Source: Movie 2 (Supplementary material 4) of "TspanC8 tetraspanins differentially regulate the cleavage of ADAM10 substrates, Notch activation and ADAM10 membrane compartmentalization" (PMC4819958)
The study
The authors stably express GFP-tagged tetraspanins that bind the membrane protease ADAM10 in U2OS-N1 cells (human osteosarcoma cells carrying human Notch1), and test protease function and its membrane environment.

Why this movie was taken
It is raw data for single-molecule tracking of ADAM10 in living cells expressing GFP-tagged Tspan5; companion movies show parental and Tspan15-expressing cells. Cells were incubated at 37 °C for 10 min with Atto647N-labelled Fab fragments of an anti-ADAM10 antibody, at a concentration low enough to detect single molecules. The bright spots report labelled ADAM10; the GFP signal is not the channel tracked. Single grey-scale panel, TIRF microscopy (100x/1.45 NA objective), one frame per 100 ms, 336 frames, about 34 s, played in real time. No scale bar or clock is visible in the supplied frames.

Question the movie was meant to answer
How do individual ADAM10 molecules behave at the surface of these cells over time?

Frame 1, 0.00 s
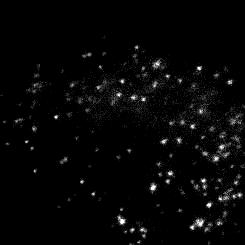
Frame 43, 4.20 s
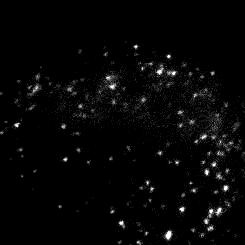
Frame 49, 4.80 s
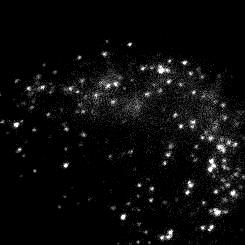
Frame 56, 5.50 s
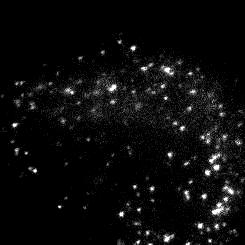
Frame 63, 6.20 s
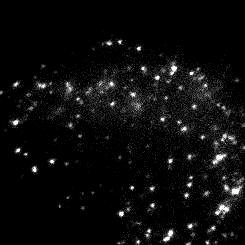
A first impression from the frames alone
The same spot position goes dark for about 7 s and is then reoccupied. Seen: a motionless spot is lost at 4.1 s, and at 11.4 s a bright motionless spot stands at the same place within the resolution of the sheets, until it vanishes in one frame at 12.9 s. This area is almost empty, so a coincidence is less likely than in crowded membrane. Inference: either ADAM10 stayed anchored for about 13 s while its dye was dark, or a fixed site captured a second molecule. The first would mean that anchored lifetimes are underestimated; the second would mean reusable traps.

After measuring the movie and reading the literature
Fluorescent spot vanishes, returns at same place
A motionless labelled ADAM10 spot went dark for about seven seconds and a bright spot then appeared abruptly at the same place within measuring error, which is rare but more frequent than chance, and may be nothing more than the dye switching off and on.

What caused the return was not tested: there is no Fab-on-glass dark-time measurement and no two-colour Fab in these files. The return itself is real.

In the lower-left part of this Tspan5 cell a labelled spot stays still from the first frame, is partial in frame 42 and gone by frame 43. The place reads at the display floor for 72 frames. At frame 115 a bright spot appears there in one frame, holds, and is gone at frame 130. Mean positions differ by 0.03 pixel, but drift and the 0.29 pixel offset of the last frames make agreement within about 0.3 pixel, or 50 nm, the safe statement.

At the main setting 3 of 34 isolated bright immobile sites in this movie were relit, against 0.05 expected from local density, with 1 of 41 in the parental and 0 of 13 in the Tspan15 movie. Changing thresholds keeps this movie above expectation but moves the counts in the others between 0 and 2. With one cell per condition nothing ties this to Tspan5.

No visible molecule approached. Either the same anchored Fab went dark and recovered, about 50%, or a fixed site took a second molecule from solution or in a dark state, about 30%. Ordinary blinking predicts many short dark gaps; the strict test found 6 returns in 103 sites with gaps of 4, 4, 12, 33, 72 and 257 frames. This counts against my preferred reading and lowered it, though very short gaps were joined by the tracker. Fab stuck to glass looks less likely: no immobile spot lies more than 8 pixels outside the lower-left outline, where about 20 would be expected at the movie-wide density. Glass beneath the cell remains untested.

Two more measurements urge caution. The loss coincides with a general brightening around frames 40-45, and the scale is clipped, so the brighter second episode proves nothing. Another site relit and vanished within one frame of this one at both ends; I found no splice and cannot explain it.

The paper reports diffusion modes from frame-by-frame tracks of at least 40 points and, in the parts read, no returns. The nearest result opened is trapping of CD9 in stable tetraspanin-enriched areas. What is left is one ADAM10 example and a small count. That anchored lifetimes ending in darkness may be underestimated is an inference.

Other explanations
1. A fixed site took a second labelled molecule: about 30%. For: excess of returns (3 of 34), no short-gap pile-up, and the Methods passages read do not state that Fab was washed out. 27 bright immobile spots in this movie appear with nothing within 7 px for 3 frames, so sudden appearance does not discriminate. Against: no visible lateral arrival, so it must have bound from solution or arrived dark; relit once only.
2. Vertical movement or a structure leaving and re-entering the TIRF field: about 10%. For: imaging conditions change around frames 40-45. Against: one-frame steps.
3. Fab stuck to glass: made less likely by a check. No immobile spot of 8 or more frames lies more than 8 px outside the hand-drawn lower-left GFP outline (3843 px2; about 20 expected at the movie-wide density of 288 such spots), and the top strip has 1 detection in 4977 px2. The site is about 34 px inside that outline. Glass under the cell was not tested.
4. Chance or shared imaging cause: about 10%. Chance alone is unlikely for the class (3 vs 0.05). But a second site (26.5, 141.3), lit in frames 1-26, relights at 116-128, within one frame of this site at both ends and about 68 px away. Noticed afterwards, unexplained; no splice or duplicate frame found. If the two share a cause, the 3 of 34 are not independent.

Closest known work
Nearest opened: PMC4036545 (passages), Atto647N-Fab tracking of CD9, which shows stable tetraspanin-enriched areas in exchange with the membrane that trap molecules for seconds. Same: method and the idea of a lasting trap. Different: areas rather than one point, CD9 rather than ADAM10, no dark gap. Left as new: one ADAM10 example and a small count of same-place returns.
PMC4819958 (opened): same movie, no returns analysed. PMC8395132 (opened passages): same laboratory, about one probe per Fab, 50 nm accuracy for an immobile Atto647N molecule, which covers the offsets here. PMC11301680 (opened passages): repeated dye switching in live tracking, other dye (TMR), bacteria. PMC9320997 (opened passages): confinement hotspots of neuronal receptors. PMC6892437 (opened, no tracking match). PMC3144238 (abstract only): blinking molecules in PALM counting. PMC2518714 not available. No Atto647N dark times for these conditions were found.

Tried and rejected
Duplicate frames: none. Replay or splice: correlation of frames 115-129 with frames 1-26 does not stand out. Visible lateral arrival: none. Drift: a few tenths of a pixel, too small to make or erase the match. Brightness as proof of a second molecule: rejected, clipped and saturated. The 0.03 px agreement as proof of identity: rejected, smaller than drift and residual error. Falling return rate as proof of dye dark states: withdrawn, because the strict test shows no short-gap pile-up. The uniform-density figure for the left region (6 pairs within 0.5 px against 0.02) is not relied on: pairs are not independent and some are dim flickering spots. A first tracker gave no output and was replaced.

